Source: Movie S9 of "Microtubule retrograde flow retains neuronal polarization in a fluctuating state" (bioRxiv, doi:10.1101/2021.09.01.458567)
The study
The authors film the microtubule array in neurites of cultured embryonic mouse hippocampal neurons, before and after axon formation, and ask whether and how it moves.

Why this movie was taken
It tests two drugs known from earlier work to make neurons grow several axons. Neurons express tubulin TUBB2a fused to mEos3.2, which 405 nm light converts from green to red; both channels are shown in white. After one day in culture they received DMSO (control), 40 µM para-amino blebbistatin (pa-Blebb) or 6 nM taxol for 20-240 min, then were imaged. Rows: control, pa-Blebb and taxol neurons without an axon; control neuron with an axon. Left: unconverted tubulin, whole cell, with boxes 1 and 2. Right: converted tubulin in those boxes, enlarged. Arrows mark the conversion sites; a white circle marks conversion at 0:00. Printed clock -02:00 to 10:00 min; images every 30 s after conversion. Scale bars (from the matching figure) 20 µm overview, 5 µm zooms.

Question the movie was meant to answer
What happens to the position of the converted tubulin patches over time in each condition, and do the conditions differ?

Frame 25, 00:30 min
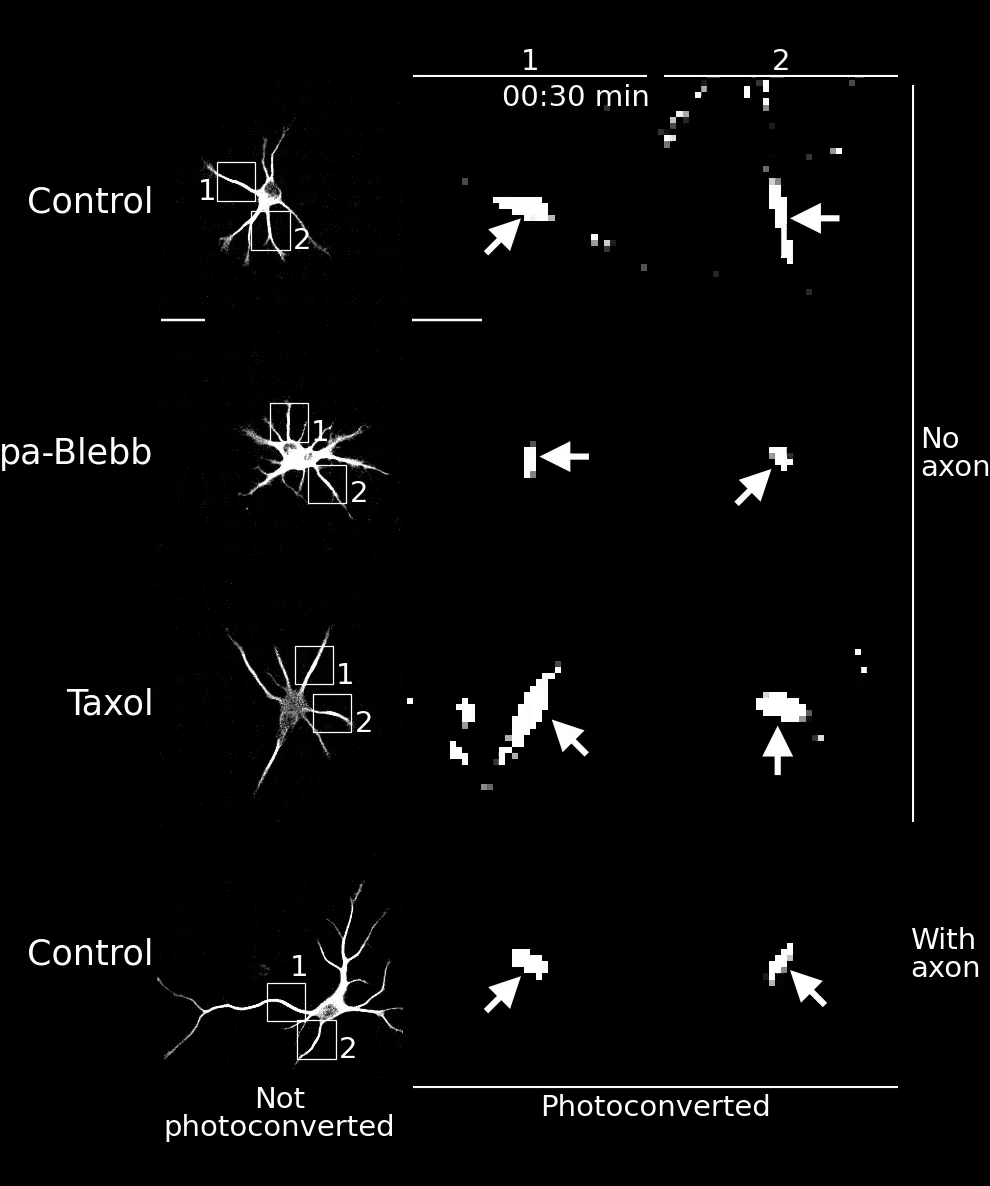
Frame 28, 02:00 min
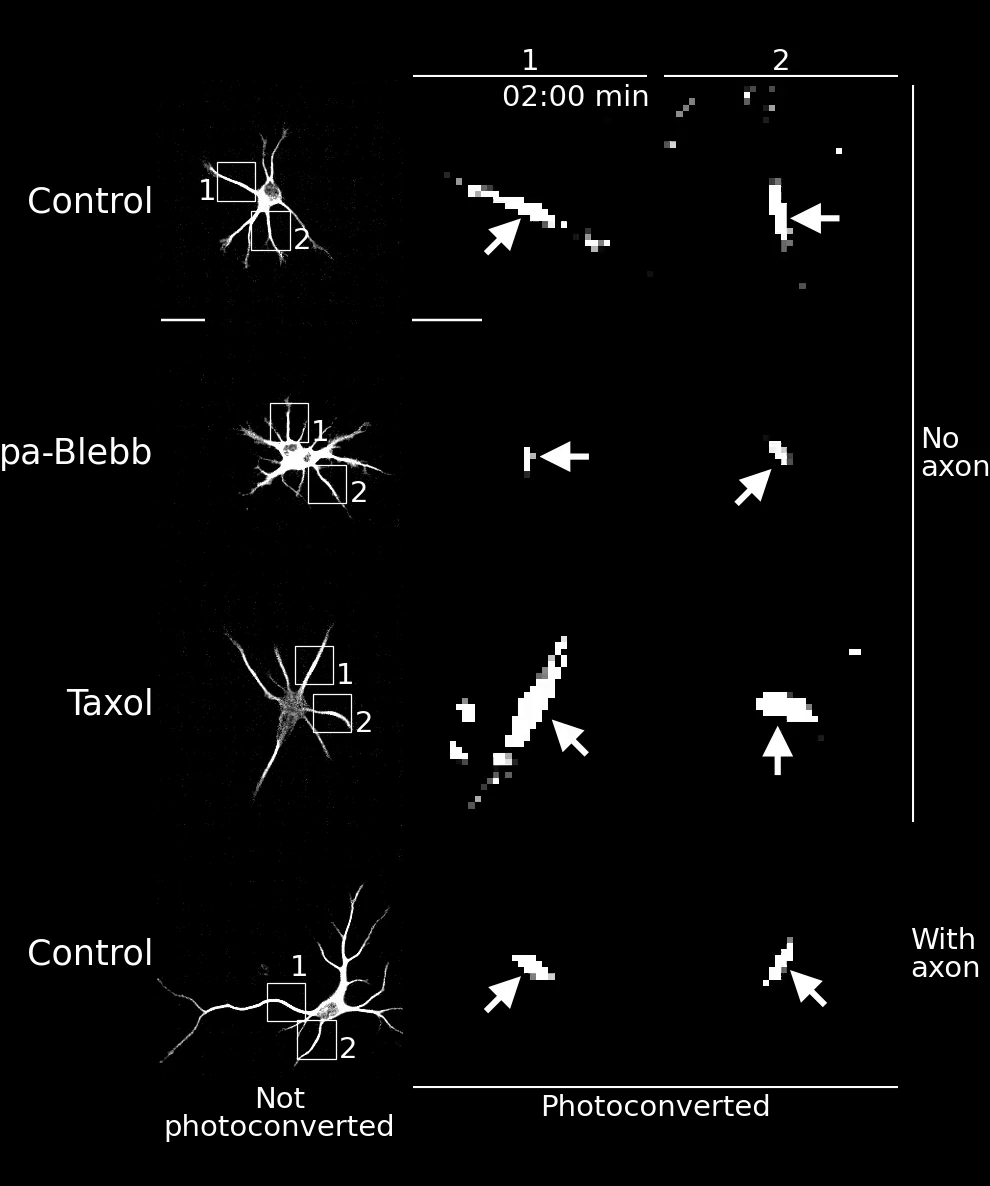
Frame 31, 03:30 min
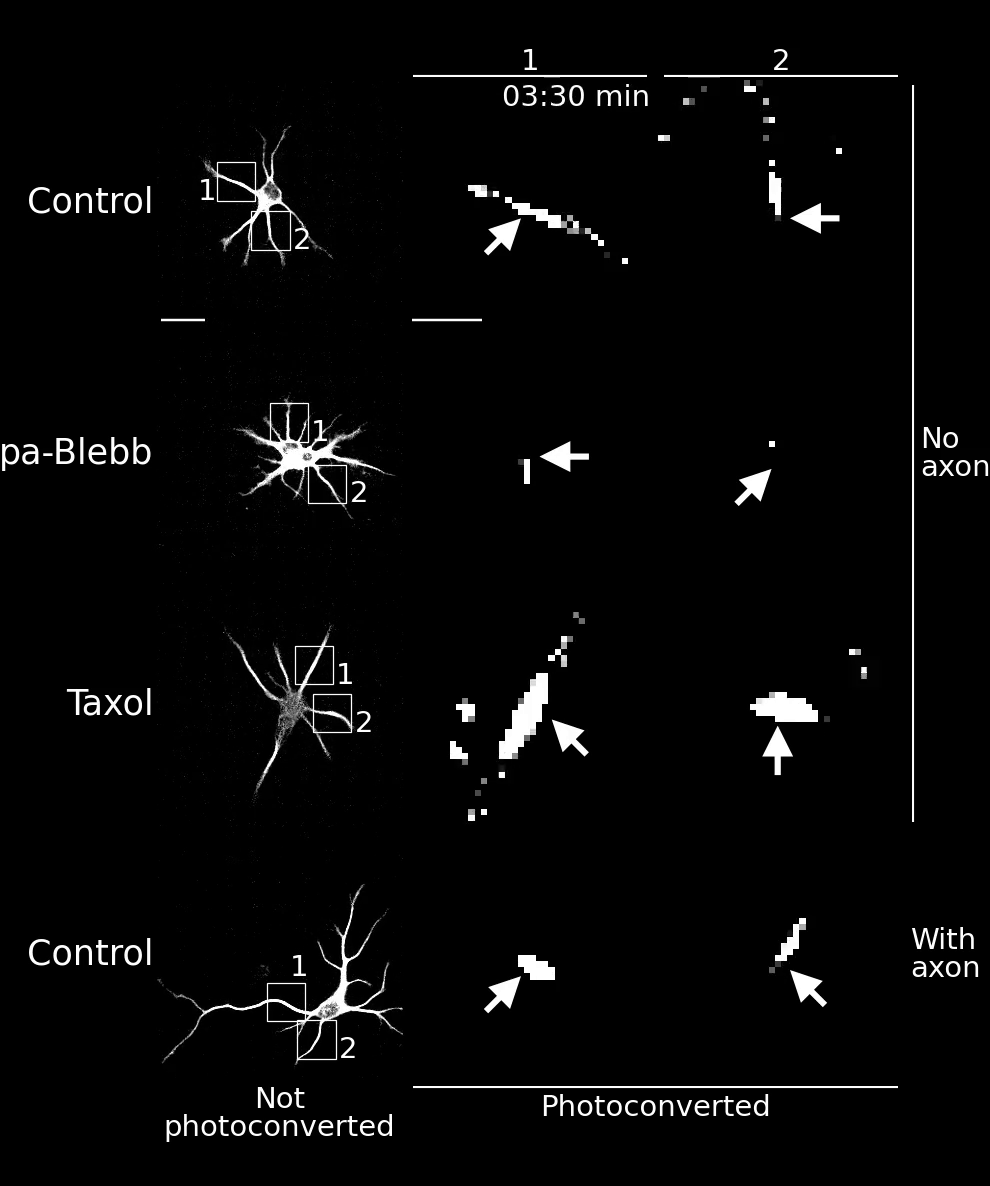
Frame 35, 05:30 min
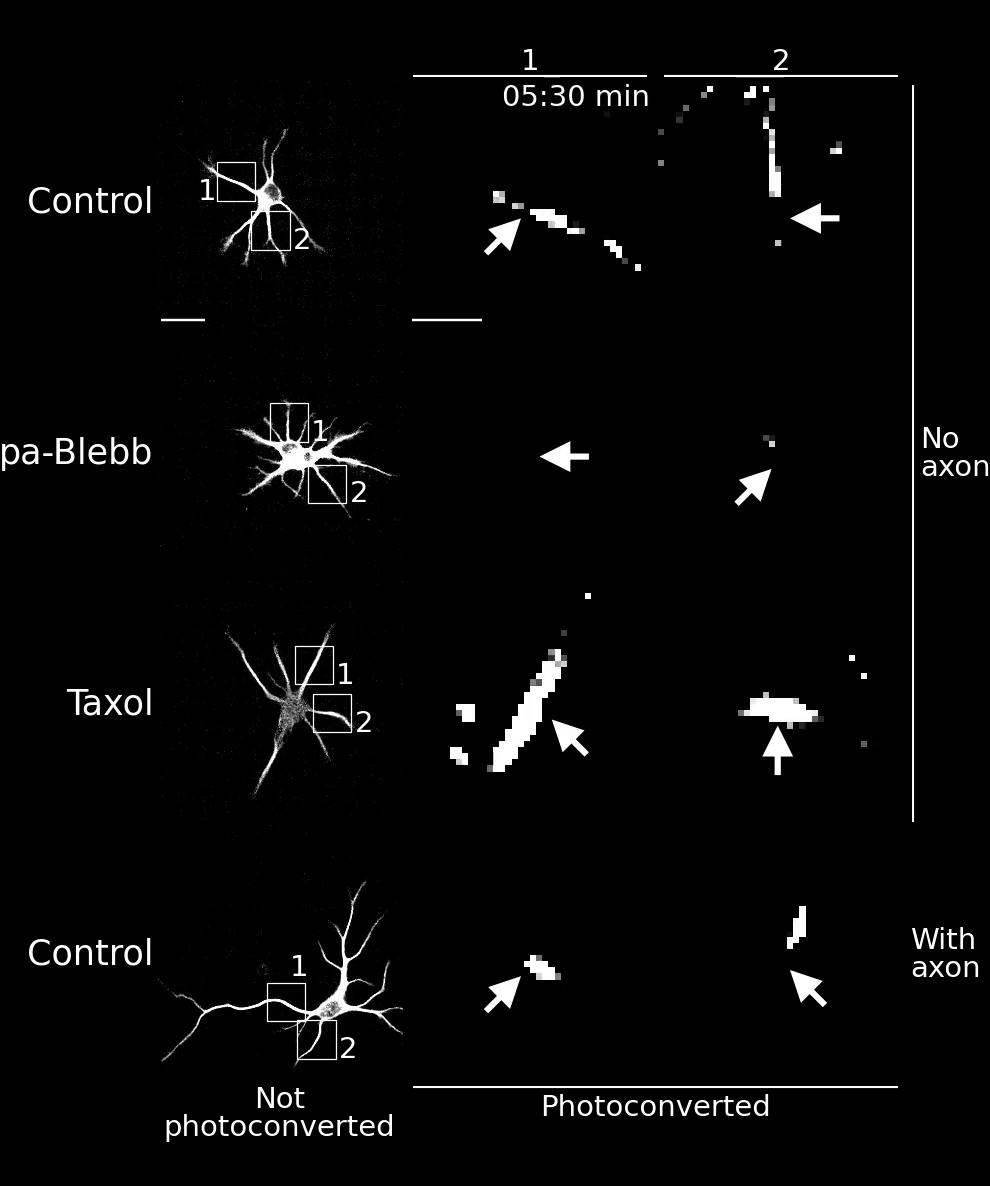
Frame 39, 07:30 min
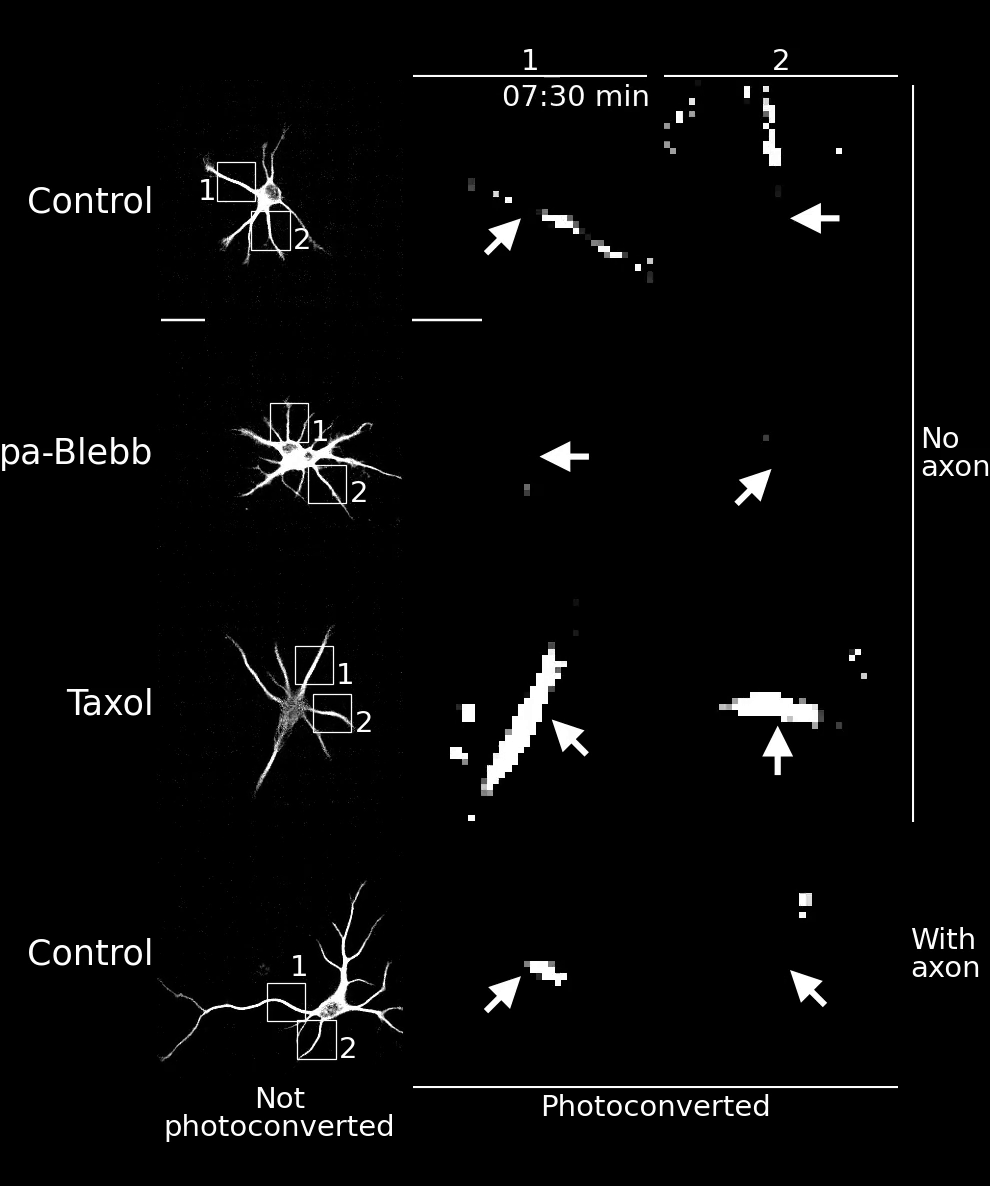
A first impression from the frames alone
One cell moves its minor-neurite microtubule array somaward while the axon array only creeps. Seen: patches of similar starting length diverge. The minor-neurite patch leaves its arrow from about 03:00-03:30 and ends roughly 5-6 µm somaward, while the axon patch shifts only about 1-1.4 µm the same way. Established: both ends of a patch shift when polymer moves, whereas turnover only dims it. Inference: transport is regulated per neurite, because both sites share one soma. The axon's slow creep suggests damping rather than a full stop.

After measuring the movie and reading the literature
Tubulin drifts homeward faster outside the axon
In one nerve cell that has grown an axon, marked microtubule material moved about six micrometres toward the cell body in a short neurite but only about one in the axon over ten minutes, which is the result the paper itself reports and plots.

What cannot be tested here comes first. One neuron cannot show that axon identity sets the speed, and the movie holds no perturbation of a single neurite. What can be tested is whether the marked microtubules moved, and by how much.

They did. From 0:30 to 10:00 the minor-neurite mark moved 5.6 µm somaward and the axon mark 1.3 µm, slopes of 0.70 and 0.13 µm/min, stable across thresholds. Both ends of each mark moved: 1.5 and 1.3 µm in the axon, 6.6 and 4.6 µm in the minor neurite, as expected if polymer moves. Cell drift was about 0.1 µm net. The faint tip of the minor neurite was still extended at 06:30, when the mark had already moved over 3 µm; it withdrew to its pre-conversion level later, so retraction may add to the end but did not start the motion.

The axon mark is the slower in 3 of 3 axon-bearing cells: here, in Movie S3 (11.4 against 1.9 px) and in Movie S4 (7.0 against 2.3 µm, or 3.9 against 2.3 µm without the first image). In 2 of 2 cells without an axon, both neurites move: S1 and the control in this movie (3.9 and 6.1 µm).

Several measurements temper the claim. In the first 1.5 min the axon mark is the faster one. The minor mark ends at 2.5 camera pixels. The two neurites of the cell without an axon differ too, 0.44 and 0.71 µm/min, though both exceed this axon. Published axon and minor-neurite ranges overlap. Thus "damped rather than stopped" is supported for this cell; "regulated per neurite" means only that neurites sharing a soma differ, with mechanism untested.

None of this is new. It is the source paper's central result: 0.61 against 0.23 µm/min, Fig. 2B in 28 cells, Fig. S3 in 3D, Fig. S4 at later stages, and Fig. S5 for neurites about to become the axon. Fig. 4C prints this same cell at three times. The published version repeats it (PMC9635824), and an independent group found flow dampened in the axon and retained in dendrites (PMC9635826).

A short still period before the minor mark starts to run is the only leftover. It is hinted at in S3, not clear in S1, and too short to trust at this pixel size.

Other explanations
1. Drift: about 0.1 µm net against 5.6 µm; below 0.01.
2. Retraction dragging the patch: the faint tip is still out at 06:30 (y 1064-1071, against 1056 before conversion), when the patch mean has moved 3.2-3.9 µm; the tip then returns to y 1056. Against my reading: the tip does withdraw in the last minutes, so a late contribution is possible. About 0.05. Fig. S2C shows flow without retraction.
3. Uneven loss of signal shifting a centroid: leading ends enter dark neurite in both, which loss cannot do; 0.03, though loss does shrink the minor patch.
4. Diffusion of free tubulin: trailing ends advance in both neurites; 0.02. Early two-way spread does occur in box 1 of the cell without an axon.
5. Ordinary difference between neurites, unrelated to axon identity: published ranges overlap and the unpolarised pair differs 1.6-fold, but both of its neurites exceed this axon more than threefold; about 0.12 for this single cell.

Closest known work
PMC9635824 (opened by passages): the published version of the source; same finding and numbers, adds brain slices and two patches along one axon.
PMC9635826 (opened by passages): nearest independent paper; photoactivatable tubulin in rat hippocampal neurons, flow strongly dampened in the stage 3 axon and retrograde flow retained in dendrites (62 axon and 30 dendrite regions), plus local Rac1 and anchoring tests. Same contrast, different probe, causal tests added. Nothing in the present finding is left as new against either.
PMC12718633 (opened by passages): retrograde flow of stable microtubules in stage 2 neurites, median 0.15 µm/min; cites both.
PMC5544698 (not opened, abstract): bulk forward movement in chick and Aplysia neurites; other cells, opposite direction.

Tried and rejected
Drift, tip retraction as the cause, dimming without movement (edges), threshold choice, scale error. A first crop of row 1 box 1 in a check cut the patch; it was redone in a check and only that is used. A general pause after conversion is not established. pa-Blebb and taxol rows were not remeasured.

